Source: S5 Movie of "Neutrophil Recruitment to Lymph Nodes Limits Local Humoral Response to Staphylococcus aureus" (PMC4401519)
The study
The authors inject killed or live Staphylococcus aureus under the skin of mice next to the inguinal lymph node, image the node in the living animal by two-photon microscopy, and ask how neutrophils behave there and whether they affect the antibody response.

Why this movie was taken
It looks at neutrophils and B cells together in a node 12 h after injection of killed, unlabelled S. aureus particles (so bacteria are not visible). The host is a LysM-GFP mouse: neutrophils are bright green, and other myeloid cells can be dimmer green. Red cells are DsRed B cells transferred from a donor mouse about 24 h before imaging. Evans Blue in the blood shows vessels (gray, here also pinkish); blue is collagen (second harmonic signal). The field lies around a blood vessel near the border of a B cell follicle. Single panel; 60 µm deep z stacks every 12 s; the printed clock runs from 0 to about 43 min, although the caption says 60 min. Scale bar 50 µm. Arrows and circles were added by the authors to mark selected cells.

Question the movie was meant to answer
Do neutrophils and B cells meet in the node of an injected mouse, and if so, what do these encounters look like over time?

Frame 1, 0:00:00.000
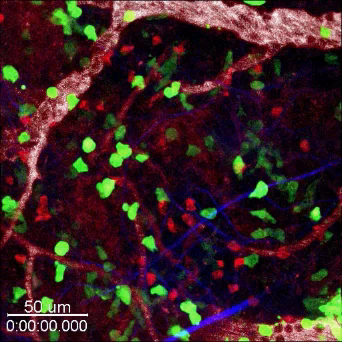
This is an inflamed lymph node near a follicle border, where blood vessels, collagen fibres, innate phagocytes and B cells share a small space. B cells normally enter from blood through high endothelial venules and crawl along stromal networks in search of antigen. A resting node holds few neutrophils, but bacterial material draws them in through blood or lymph. The experiment asks whether these recruits physically meet B cells, a possible route for influencing the antibody response.

Twelve hours after the killed bacteria, recruitment is well under way: dozens of bright LysM-GFP cells, presumably neutrophils, lie in the tissue, singly and in small groups. Between the thick collagen and a second large vessel they are packed into a dense cluster about 25–30 µm across, possibly a swarm, cut off by the field edge. Others overlie the Evans Blue-filled vessels, perhaps adhering to or crossing the wall, though a still cannot show which. Some are round and others tapered or lobed, a mix that suggests some are crawling. Dimmer, often elongated GFP cells are probably monocytes, macrophages or dendritic cells. The transferred DsRed B cells are scattered through the tissue and along small vessels. A few already abut GFP cells, including one against a dimmer myeloid cell beside a small vessel and one touching a brighter, probable neutrophil. If the stack is projected, overlap in depth could mimic contact, so only shared movement or persistence will reveal true encounters.

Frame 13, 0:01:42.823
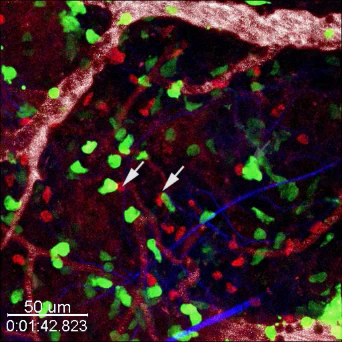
B cells and myeloid cells are pairing for different lengths of time, and some pairs outlast the whole 1 min 43 s, which makes chance overlap in depth less likely. At the left arrow, a bright, probable neutrophil stays against the same B cell while barely moving. At the right arrow, the dimmer GFP cell narrows and swings around its B cell without losing contact, as a crawling cell would if still attached or simply squeezing past. By contrast, another dim GFP cell near the curved small vessel separates from its B cell.

A third encounter has gained a partner: a bright neutrophil beside a collagen fibre extends a protrusion and crawls about 13 µm, roughly 8 µm/min, to a B cell already touching another GFP cell. Local attractants probably guide neutrophils here, but random crawling in crowded tissue could also bring them together. Along the large vessel, one GFP cell keeps its place while a neighbour disappears, possibly released into flow.

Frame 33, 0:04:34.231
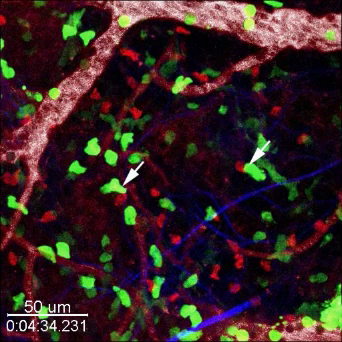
B cells and neutrophils are making contacts of quite different stability. The neutrophil and B cell paired since the start stay together, but the B cell slides about 8 µm around the neutrophil's edge while the neutrophil pushes out a blunt protrusion. That fits a mobile, crawling contact better than a fixed junction. The dimmer GFP cell and its B cell, by contrast, separate between about 3:37 and 4:11, favouring the "squeezing past" reading. At the newly marked pair, the neutrophil reshapes and appears to climb over its B cell by 3:37, then lies beside it again, so contact lasts nearly 3 min. Shared crawling routes could explain the short meetings; adhesion probably helps hold the longer ones, though molecules are not visible.

Supply from blood also seems to continue: two round GFP cells appear in the large vessel by 2:40 and stay put, presumably arrested on its wall. Neither visibly crosses into the tissue.

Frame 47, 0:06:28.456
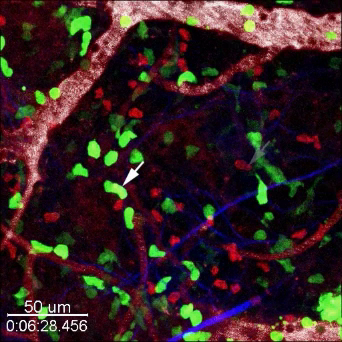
Neutrophils are ending some B cell contacts while keeping others. At the right arrow, the neutrophil withdraws between about 5:08 and 5:31, ending a meeting of roughly 3.5 min. It then crawls about 13 µm away, near 7 µm/min, drawing out a thin tail on the side facing the B cell. Actomyosin contraction probably pulls that rear in; lingering adhesion could also stretch it, but no bridge to the B cell is visible. The B cell hardly moves, so the neutrophil ends this contact.

At the left arrow, the neutrophil retracts its protrusion and becomes compact, yet still touches its B cell after almost 6.5 min. Reshaping alone therefore does not break contact.

B cells can also start meetings: one crawls about 14 µm to abut a neutrophil at the curved small vessel, which bends into a crescent. That neutrophil shifts toward the vessel's edge, but exit is not established. The two GFP cells in the large vessel stay arrested.

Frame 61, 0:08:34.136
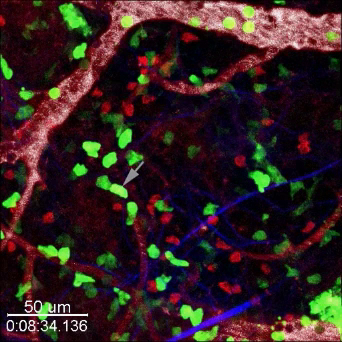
B cells and phagocytes keep exchanging partners. At the remaining arrow, a gap of about 3 µm now separates the B cell below from the GFP cell, so that contact has probably loosened or ended. The marked body has mixed GFP and DsRed signal, so another B cell could overlap it in depth. It now resolves beside a dimmer GFP cell, so what I called one neutrophil retracting a protrusion may be two cells.

In the centre, B cells gather on both sides of a dimmer myeloid cell, and one slides about 7 µm around its edge while touching it. Attractants or a shared stromal path could draw them there; antigen display is possible but untested. Nearby, a bright neutrophil turns, elongates and crawls about 12 µm (near 6 µm/min) to reach a faint DsRed object.

The neutrophil that left its B cell pulls in its tail but does not rejoin it. A third round GFP cell lodges in the large vessel by 7:25 and stays, consistent with continuing arrest.

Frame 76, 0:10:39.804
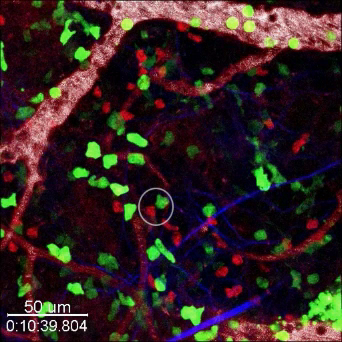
A dimmer GFP cell in the centre loses one B cell partner but keeps another. In the newly circled pair, the GFP cell stretches out beside its B cell at about 9:54, then rounds up by 10:39, and the two still touch at an edge. The second B cell, which flanked it earlier, now appears to lie several micrometres away. One B cell can therefore leave while the other stays, so gathering here does not mean uniform binding; adhesion or plain crowding could hold the remaining one.

At the earlier arrow, the B cell stays clear of its first neutrophil, but by about 9:50 it comes up against the next neutrophil, within 3 min of losing the first. The two neutrophils lie so close together that crowding alone could bring this about. Nearby neutrophils keep crawling: an elongated one moves about 9 µm to lie alongside another GFP cell, so they meet each other as well as B cells.

Blood delivery continues. Two more round GFP cells lodge where the curved small vessel joins the large one by about 10:05 and remain, probably adhering to the wall; neither visibly crosses it.

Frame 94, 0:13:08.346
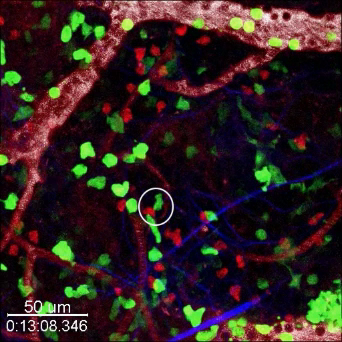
The circled B cell gains a second phagocyte partner. Between about 11:48 and 12:45, the elongated neutrophil that had been lying beside another GFP cell pulls away from it and crawls roughly 11 µm, near 11 µm/min. It reaches the B cell front-first, with its body trailing behind. The dimmer GFP cell still appears to touch the same B cell, so the neutrophil joins this contact rather than replacing it. A local attractant could draw it there, but a shared stromal path would fit as well.

At the collagen fibre, a B cell slides around a GFP cell's edge to lie beside it, again a mobile contact.

Beside the large vessel, a tissue neutrophil stretches up to the wall by about 11:25, stays for over a minute, then bends along it. It may be probing the wall or following a perivascular path; entry into blood is not visible. Inside the vessel, most round GFP cells keep their places while a few shift about 4–6 µm, so arrest probably allows some crawling or nudging by flow.

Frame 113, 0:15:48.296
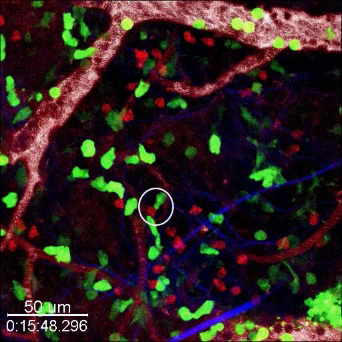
The circled B cell keeps both phagocyte partners while neighbouring contacts break. The neutrophil that arrived around 12:45 still meets it end-on about 3 min later, staying stretched to roughly 20 µm, and the dimmer GFP cell still touches its other side. A crawling neutrophil can cover such a distance in 2–3 min, so holding its place suggests adhesion or a local cue, though crowding could also confine it. By 15:48 its rear meets another neutrophil, forming a chain.

Beside this group, the B cell that had lost the first arrowed neutrophil now lies at or within about 2 µm of both that neutrophil and its neighbour, so the lost partner stays within reach.

At the collagen fibre, the B cell is the one that leaves: between about 13:54 and 15:02 it crawls roughly 7 µm clear of a GFP cell that barely moves. B cells nearby also separate from one another, suggesting that many meetings here are incidental.

A bright, probable neutrophil emerges away from any visible vessel by 14:28 and crawls on, probably entering from outside the imaged depth. The GFP cells in the large vessel stay arrested.

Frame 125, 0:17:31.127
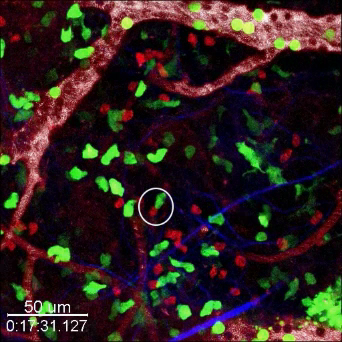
A neutrophil ends its meeting with the circled B cell while the dimmer GFP cell holds on. The neutrophil still touches or nearly touches the B cell at 16:11, but by 16:22 its tip pulls back, ending about 3.5 min of contact. The B cell stays put, so the neutrophil does the leaving, probably by switching polarity so that its former front becomes the rear. The two neutrophils of the chain then cross at about 16:45 and separate, one stretching away past the other; which is which becomes uncertain during the overlap. The dimmer GFP cell has now stayed with this B cell for over 7 min, which favours adhesion or shared confinement over chance passing.

Near the collagen fibre, a neutrophil elongates and crawls away from a dimmer GFP cell, with thin trailing strands that may be retraction fibres. Another bright cell fades within about 35 s, probably by leaving the imaged depth. A further round GFP cell lodges in the large vessel by 16:11 and stays, so supply from blood continues.

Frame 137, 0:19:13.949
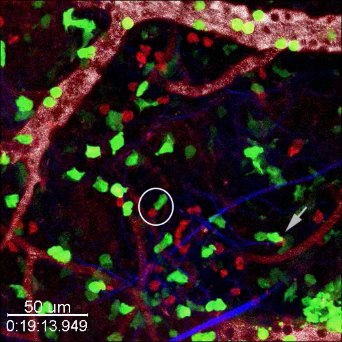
A neutrophil reaches a B cell that already sits against a dimmer GFP cell, repeating the threesome pattern seen earlier. At the new arrow, beside the curved small vessel nearest the collagen fibres, the neutrophil crawls about 13 µm, past a dimmer, nearly stationary GFP cell, and meets the B cell by about 18:51. It then overlaps part of the B cell, while the B cell barely moves. A local attractant could account for such convergence, but so could shared stromal paths.

Another threesome forms without any long approach: the B cell that had left the first arrowed neutrophil by about 7:20 touches that same neutrophil and its neighbour at once from about 18:45. Contact can therefore be lost and regained between the same cells.

In the circle, the dimmer GFP cell and its B cell still touch after roughly 9 min, so this pair continues to outlast most neutrophil contacts.

In the large vessel, another GFP cell appears stretched beside an arrested one at 18:51 and is round by 19:13, probably captured from flow and settling on the wall. Farther along, a tapered GFP cell moves roughly 10 µm in a minute across the vessel edge. It shows less Evans Blue overlap than the round cells, so it may be crawling outside the wall rather than crossing it.

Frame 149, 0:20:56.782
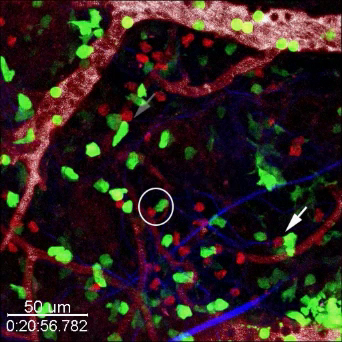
The arrowed neutrophil crawls around its B cell without letting go. It hooks over the B cell at about 20:22–20:34 and by 20:56 lies on the far side, stretched toward the small vessel. It has travelled roughly 11 µm and left its dimmer GFP neighbour, while the B cell barely moved. Contact has lasted about 2 min and again looks sliding rather than fixed.

Another neutrophil begins a similar threesome at the newly arrowed pair, where it elongates until its front reaches, or nearly reaches, a B cell already beside a dimmer GFP cell. The B cell between two neutrophils keeps touching both, now for about 2 min, and the circled pair persists past 10 min.

Beside the thick collagen, the dense GFP cluster starts to spread after 20 min of little net change. From about 20:02 one of its bright cells, partly overlapping Evans Blue, stretches out along the edge of the second large vessel. It could be arriving from blood or crawling along the wall.

In the side branch of the large vessel, one GFP cell becomes oval and moves about 12 µm along the lumen. At 7 µm/min, far slower than free flow, it is probably crawling on endothelium, which strengthens the earlier suggestion that arrested cells can move.

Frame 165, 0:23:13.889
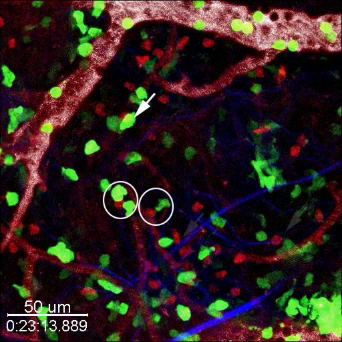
Neutrophils are prolonging one B cell meeting while abandoning another. At the upper arrow, the stretched neutrophil climbs onto its B cell by about 22:05, then becomes compact and stays over it beyond 23:00, with the dimmer GFP cell still alongside. Its switch from crawling to holding suggests adhesion or a local stop cue. At the curved small vessel, by contrast, the neutrophil leaves its B cell between about 21:31 and 22:05, ending roughly 3 min of contact. Its bright body gives way to diffuse GFP signal along the vessel, so it may have moved deeper, flattened on the wall or entered blood; the frames cannot separate these.

In the newly circled group, the two neutrophils have touched their B cell since about 18:45, over 4 min. The older circled pair stays touching or nearly touching past 12 min.

The dense GFP cluster keeps expanding, to roughly 500 µm² in projection from about 430. The bright cell at the second vessel's edge turns away from the wall at about 22:26 and moves back toward the cluster, as neutrophils drawn to a swarm would.

In the side branch, the crawling GFP cell fades, then a round one appears about 8 µm farther along by 22:28, either the same cell or a new arrival.

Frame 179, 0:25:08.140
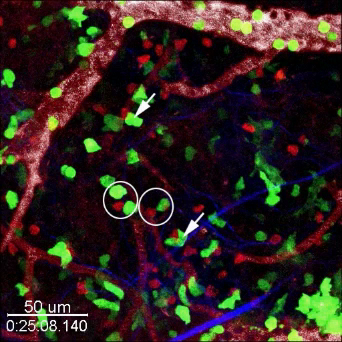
Neutrophils are remaking their contact with B cells by changing shape. At the lower arrow, a compact neutrophil stretches under its B cell from about 23:48 and by 25:08 bends around two sides of it, while the B cell moves only a few micrometres. The larger contact area favours active crawling over the B cell, perhaps with adhesion; overlap in depth could exaggerate it, and nothing shows engulfment. At the upper arrow, the neutrophil slides about 4 µm off its B cell but still touches it, so the holding I described was temporary.

The two neutrophils flanking the circled B cell stay at or near contact past 6 min, though the earlier partner begins to draw off. In the older pair, the GFP cell pulls in its arm and rounds up, leaving contact doubtful after about 15 min.

At the upper collagen fibre, a bright cell pushes a rounded front roughly 10 µm past it while its rear stays behind.

In the second large vessel, a GFP cell that had sat round and still changes shape at about 23:59 and shifts about 6 µm to the vessel's outer border by 25:06, where less Evans Blue surrounds it. It may be starting to leave, or crawling over the wall. The cluster beside it now spans up to 37 µm. Most GFP cells in the first large vessel stay arrested.

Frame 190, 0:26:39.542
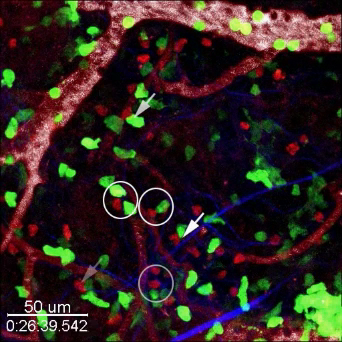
Neutrophils are reversing some extensions while keeping B cell contact elsewhere. At the lower arrow, the neutrophil draws in the part that lay under its B cell and becomes compact on one side, still touching it. The wrapping was therefore temporary, as expected of a crawling cell changing shape rather than engulfing. At the upper arrow, contact also continues, now beyond 4.5 min.

In the circled threesome, the hold loosens on one side. A gap of about 2 µm separates the B cell from its earlier neutrophil partner from about 25:23, while the other neutrophil still touches or nearly touches it. Flanking therefore does not mean unbroken contact.

Near the thick collagen fibre, a neutrophil slides off a B cell that barely moves and stretches to about 20 µm, its tip overlapping the fibre by 26:28. It may be using the fibre as a path, though depth overlap is possible. Beyond it, the dense GFP cluster has grown to over 600 µm², nearly double its size at the start.

At the upper fibre, the bright cell withdraws its front between about 26:05 and 26:39 and spreads on the side it came from, so its body has not crossed. Most vessel cells remain arrested.

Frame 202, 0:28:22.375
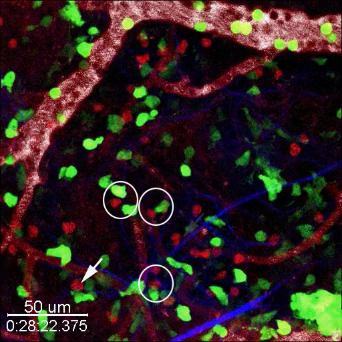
Neutrophils are leaving both arrowed B cells while another B cell draws a new threesome. At the upper arrow, the neutrophil reshapes and crawls about 6 µm away by 27:48, ending roughly 5.5 min of contact; its B cell barely moves. At the lower arrow, the neutrophil disappears within 25 s and its B cell stays intact and in place, so the neutrophil probably crawled out of the imaged depth. Another bright one appears nearby at 27:48, probably by the reverse route. Holding is thus long but reversible, as expected of weak adhesion.

At the newly arrowed B cell, a stretched neutrophil draws its rear up beneath the B cell, beside a dimmer GFP cell. In the circled threesome, the B cell comes free of both neutrophils: gaps of about 2 µm lie on each side by 27:56, after 8–9 min in which at least one had touched it.

The neutrophil at the thick fibre pulls its tip off and shortens, weakening the path idea. At the upper fibre, the bright cell extends again and moves its body onto the fibre, so its earlier withdrawal was only a pause.

In the second large vessel, the GFP cell at the outer border swings back over the lumen by 28:21 and overlaps Evans Blue more strongly again, so it had not left for good.

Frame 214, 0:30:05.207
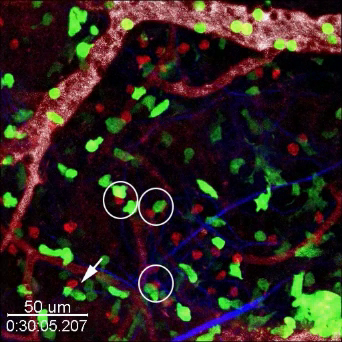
Neutrophils keep both passing and persistent contacts going. By about 29:30 a neutrophil near the end of the lower small vessel crawls a few micrometres and meets a nearly stationary B cell front-first, its pointed rear trailing. Another, with no visible B cell partner, elongates and crawls about 18 µm, near 10 µm/min, so these cells are still searching fast.

The B cell between the two circled neutrophils moves back against its earlier partner by about 29:12, but a gap of 2–3 µm remains on the other side. A loose, one-sided contact fits this better than a stable triple junction. The older pair touches again, so my doubt about it was premature or contact has resumed. In the lower circle, GFP cells shift over much of their B cell by 29:53, while a nearby neutrophil withdraws.

At the upper fibre, the bright cell splits into prongs around the fibre, then pulls its body across, leaving one thin tail. The fibre therefore does not stop it, though it may pass above or below. At the dense cluster, a neutrophil lies against the edge, and the mass with its attached cells now covers roughly 800 µm². Most vessel cells stay arrested; one in the side branch becomes oval, probably spreading on endothelium.

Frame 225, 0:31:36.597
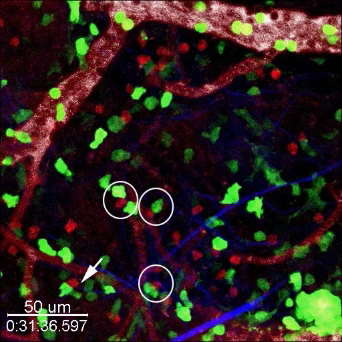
Neutrophils are changing direction and B cell partners faster than B cells move. The neutrophil at the end of the lower small vessel drops its B cell by about 30:50, after roughly 1.3 min, then narrows and dims beside a second B cell, probably moving deeper. The first B cell barely shifts.

Above it, a stretched neutrophil turns sharply, sends out two prongs, then gathers its body behind the new direction, netting about 16 µm (near 10 µm/min). Competing actin-rich fronts probably produce such turns, here toward the bright cell at the upper fibre. That cell retracts its tail and moves clear of the fibre, but above, below or around it remains unresolved.

The circled B cell stays against its earlier neutrophil partner, while the other neutrophil remains about 2 µm off. At the arrow, a bright body beside the B cell takes over the contact as the body lying beneath it dims and shrinks. Either one neutrophil is shifting its mass through depth, or a second is replacing it.

Another neutrophil stretches, then detaches from a dense GFP cluster near the thick collagen, so such clusters also exchange cells. One more round GFP cell lodges in the large vessel by 31:02.

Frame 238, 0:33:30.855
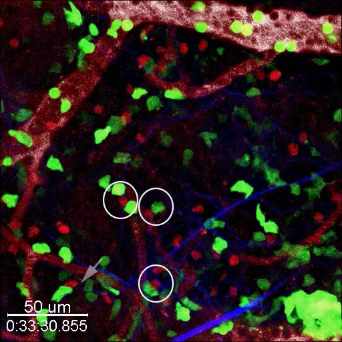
Neutrophils keep searching while the circled B cell changes sides. The neutrophil that cleared the upper fibre narrows to a waist by about 32:56, then leads its body roughly 15 µm, near 8 µm/min, leaving a thin rear. It ends touching or nearly touching a B cell beside a dimmer GFP cell, the same threesome arrangement again. The waist could be a squeeze through a tissue gap. Its neighbour pulls in its rear and arches toward the fibre without yet following.

Between the circled neutrophils, the B cell stretches across the gap and by about 33:01 touches both again, so here the B cell, not a neutrophil, remakes the contact. At the arrow, the bright body that took over the contact spreads beneath the B cell and keeps touching it, while the dimmer one disappears.

Near the thick collagen, a neutrophil stretches, then merges with the dense GFP cluster by 32:56. The cluster is now about twice its starting size and its cells are hard to tell apart. In other mouse tissues, swarming neutrophils gather and pack this way using leukotriene B4 (PMC9038224), untested here.

Dimmer GFP cells spread and gather along the lower small vessel. A B cell appears over the side branch, possibly arrested from blood, while most GFP cells in the large vessel stay put.

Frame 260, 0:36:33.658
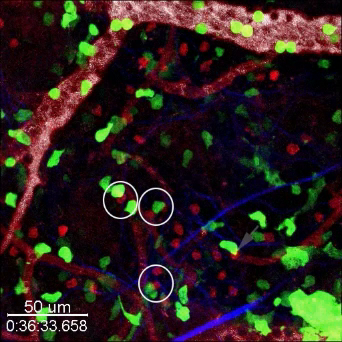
A neutrophil reaches a nearly stationary B cell by extending first and moving its body later. At the new arrow it sends out a blunt protrusion by 34:28, probably actin-driven, stretches, then bends until its tip touches the B cell at about 36:00 and overlaps it by 36:33. The turn suggests a local cue, though tissue geometry could also steer it.

Meanwhile, the neutrophil that had joined a threesome leaves by 35:02, branching as it goes; the B cell and dimmer GFP cell stay together. Its neighbour now crosses the upper fibre as well, covering about 20 µm, near 7 µm/min. At the previous arrow, neutrophil and B cell separate by about 35:08. The B cell between the circled neutrophils swaps sides: it leans on one at 33:51–34:42 with a gap of about 2 µm from the other, then is back against its earlier partner by 35:33. The two neutrophils barely move, so this B cell is shuttling between them rather than being held by both.

In the side branch, a GFP cell elongates and travels about 17 µm along the lumen while its neighbour stays put. It heads toward the large vessel, opposite to the earlier crawler in this branch. Drift with flow cannot explain both, so crawling on endothelium is strongly supported. The B cell there is no longer visible, so any arrest was brief.

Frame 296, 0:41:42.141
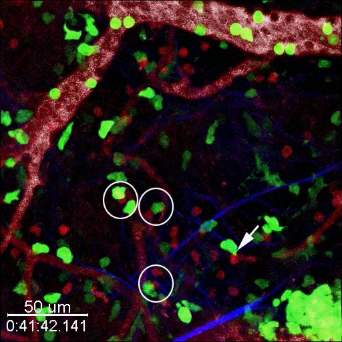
Neutrophils gather and disperse within minutes while B cells have nearly stopped moving. Beside the lower small vessel, at least one bright cell merges with a broad GFP body lying over the vessel by 37:30. The mass breaks up between 38:16 and 39:59, when a cell pulls roughly 12 µm away, near 12 µm/min. Attraction between neutrophils could produce such a brief cluster; fewer bright cells remain, so some probably left the imaged depth. The larger cluster by the thick collagen does not break up and reaches about 950 µm². By 41:42 an irregular neutrophil touches or overlaps the B cell beside a dimmer GFP cell that another neutrophil had left by 35:02, so the same pair can be visited repeatedly.

The arrowed neutrophil barely moves and still touches its B cell after over 5.5 min, though overlap shrinks. The circled B cell stays mostly under its earlier partner, about 2 µm from the other neutrophil. Trackable B cells now typically shift only about 0.6 µm in 2 min, against about 1.5 µm at the start, and bright GFP cells have also slowed. Long contacts may therefore reflect general slowing as much as adhesion.

Near the side branch, GFP cells form a ring around a dark gap about 8 µm wide by 39:59, perhaps enclosing an unlabelled cell. Most vessel cells stay arrested.

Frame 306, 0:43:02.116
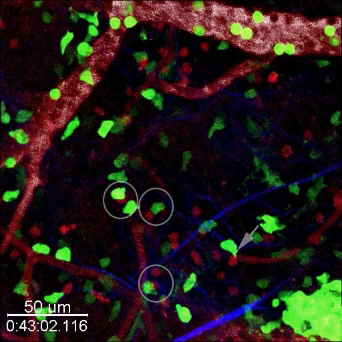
Neutrophils and B cells end the recording close together but with little movement, while a few neutrophils keep crawling. The arrowed neutrophil still touches its B cell through a narrow tip after about 7 min. In the circled threesome, the B cell remains against one neutrophil and about 2 µm from the other; this B cell has stayed beside the same two neutrophils for most of the movie, losing and regaining contact. Adhesion, confinement or the general slowing of B cells could each explain that, and what the contacts do for the B cell remains untested.

Just beyond the lower circle, a dim GFP cell crawls roughly 14 µm away from a bright neutrophil, near 10 µm/min, and brightens. Its speed suggests a neutrophil coming nearer the surface, so dimness alone does not rule out neutrophils. The cluster beside the thick collagen is at its largest, about 1000 µm², nearly three times its starting area.

Near the side branch, the GFP ring opens by 42:27, leaving no evidence of an enclosed cell. In that branch, a round GFP cell becomes angular by 42:39 and shifts about 4 µm, consistent with spreading and crawling on endothelium.

Beside the arrowed pair, Evans Blue refills a gap in the small vessel that lasted well under a minute: perhaps a leukocyte passing through the lumen, or a depth shift.

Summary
Killed bacteria have drawn neutrophils into the node, where they crawl among B cells and dimmer myeloid cells. Bright LysM-GFP cells, presumably neutrophils, travel in bursts of about 6–12 µm/min by extending a front and pulling up the rear, while many B cells barely move. Early meetings are often brief: one neutrophil left its B cell near 5:08–5:31 after 3.5 min, another at 16:22 after a similar time. Others last longer, including a 5.5 min contact ending near 27:48. One B cell stays beside the same two neutrophils for most of the movie, but its contacts open and close: it touches the first until about 7:00, both from about 18:45, neither near 27:56, and then mostly one at a time. A dimmer GFP cell stays at or near another B cell from about 10 min onward, with one doubtful interval near 25 min. B cells slow down overall: the typical shift of trackable cells over 2 min falls from about 1.5 to 0.6 µm, and bright GFP cells slow in the last 7 min.

Blood delivery runs in parallel. Round GFP cells in the first large vessel increase from two or three to roughly a dozen, mostly arrested, while some in the side branch crawl. Beside the thick collagen and a second large vessel, a dense GFP cluster changes little for 20 min, then nearly triples in area by the end. No vessel wall crossing was established.

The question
The movie answers the question partly. It clearly shows repeated close encounters: neutrophils approach, slide around, stretch beneath and leave B cells, which usually stay in place and look intact. Unbroken contacts last from about 1 min to 8–9 min for neutrophils (18:45 to about 27:50, with at least one of two touching), and proximity lasts far longer. Distinct images at about 12 s fit the printed 43 min better than the caption's 60. The best evidence is the approach from 34:28 and contact to 43:02, the departures at 16:22 and 27:48, and the lost and regained contacts of the flanked B cell. Adhesion, confinement and the general slowing of B cells could all lengthen contacts, depth overlap can mimic touching, and dimmer GFP partners may not be neutrophils. Without an uninjected control, contact-site markers or a B cell readout, specificity and effect on antibody remain open.

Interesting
1. The GFP cluster beside the thick collagen goes from about 350 µm² (25–30 µm across) to about 1000 µm² (roughly 40 µm), almost all after 20 min. Single neutrophils crawl in and sometimes out. This fits swarming around bacterial material or a damaged cell; swarms also form in the study's nodes early after labelled bacteria are injected. Growth is clear, although the field edge cuts it off; the cause is a guess. Labelled bacteria, a death dye and leukotriene B4 receptor blockade would test it.

2. GFP cells in the first large vessel mostly stay round and arrested for tens of minutes, while some in the side branch elongate and crawl, in opposite directions at different times, so flow alone does not carry them. In the second vessel, one long-arrested cell moved to the outer border near 25:06 and back over the lumen by 28:21. Local endothelial adhesion molecules may set arrest against crawling. The difference is moderately sure, the mechanism is not. Flow measurement, vessel staining and blocking LFA-1 or Mac-1 would help.

3. B cells slow as the cluster grows, yet the study's wider view of a node at the same stage shows no clear slowing of follicle B cells over an hour. In other work, naive follicular B cells average about 8 µm/min (PMC9627044). The slowing could be a local response, arrest on antigen, or an effect of imaging; confidence in the slowing is moderate, in any cause low. Repeating it with lower laser dose and an uninjected node would separate these.

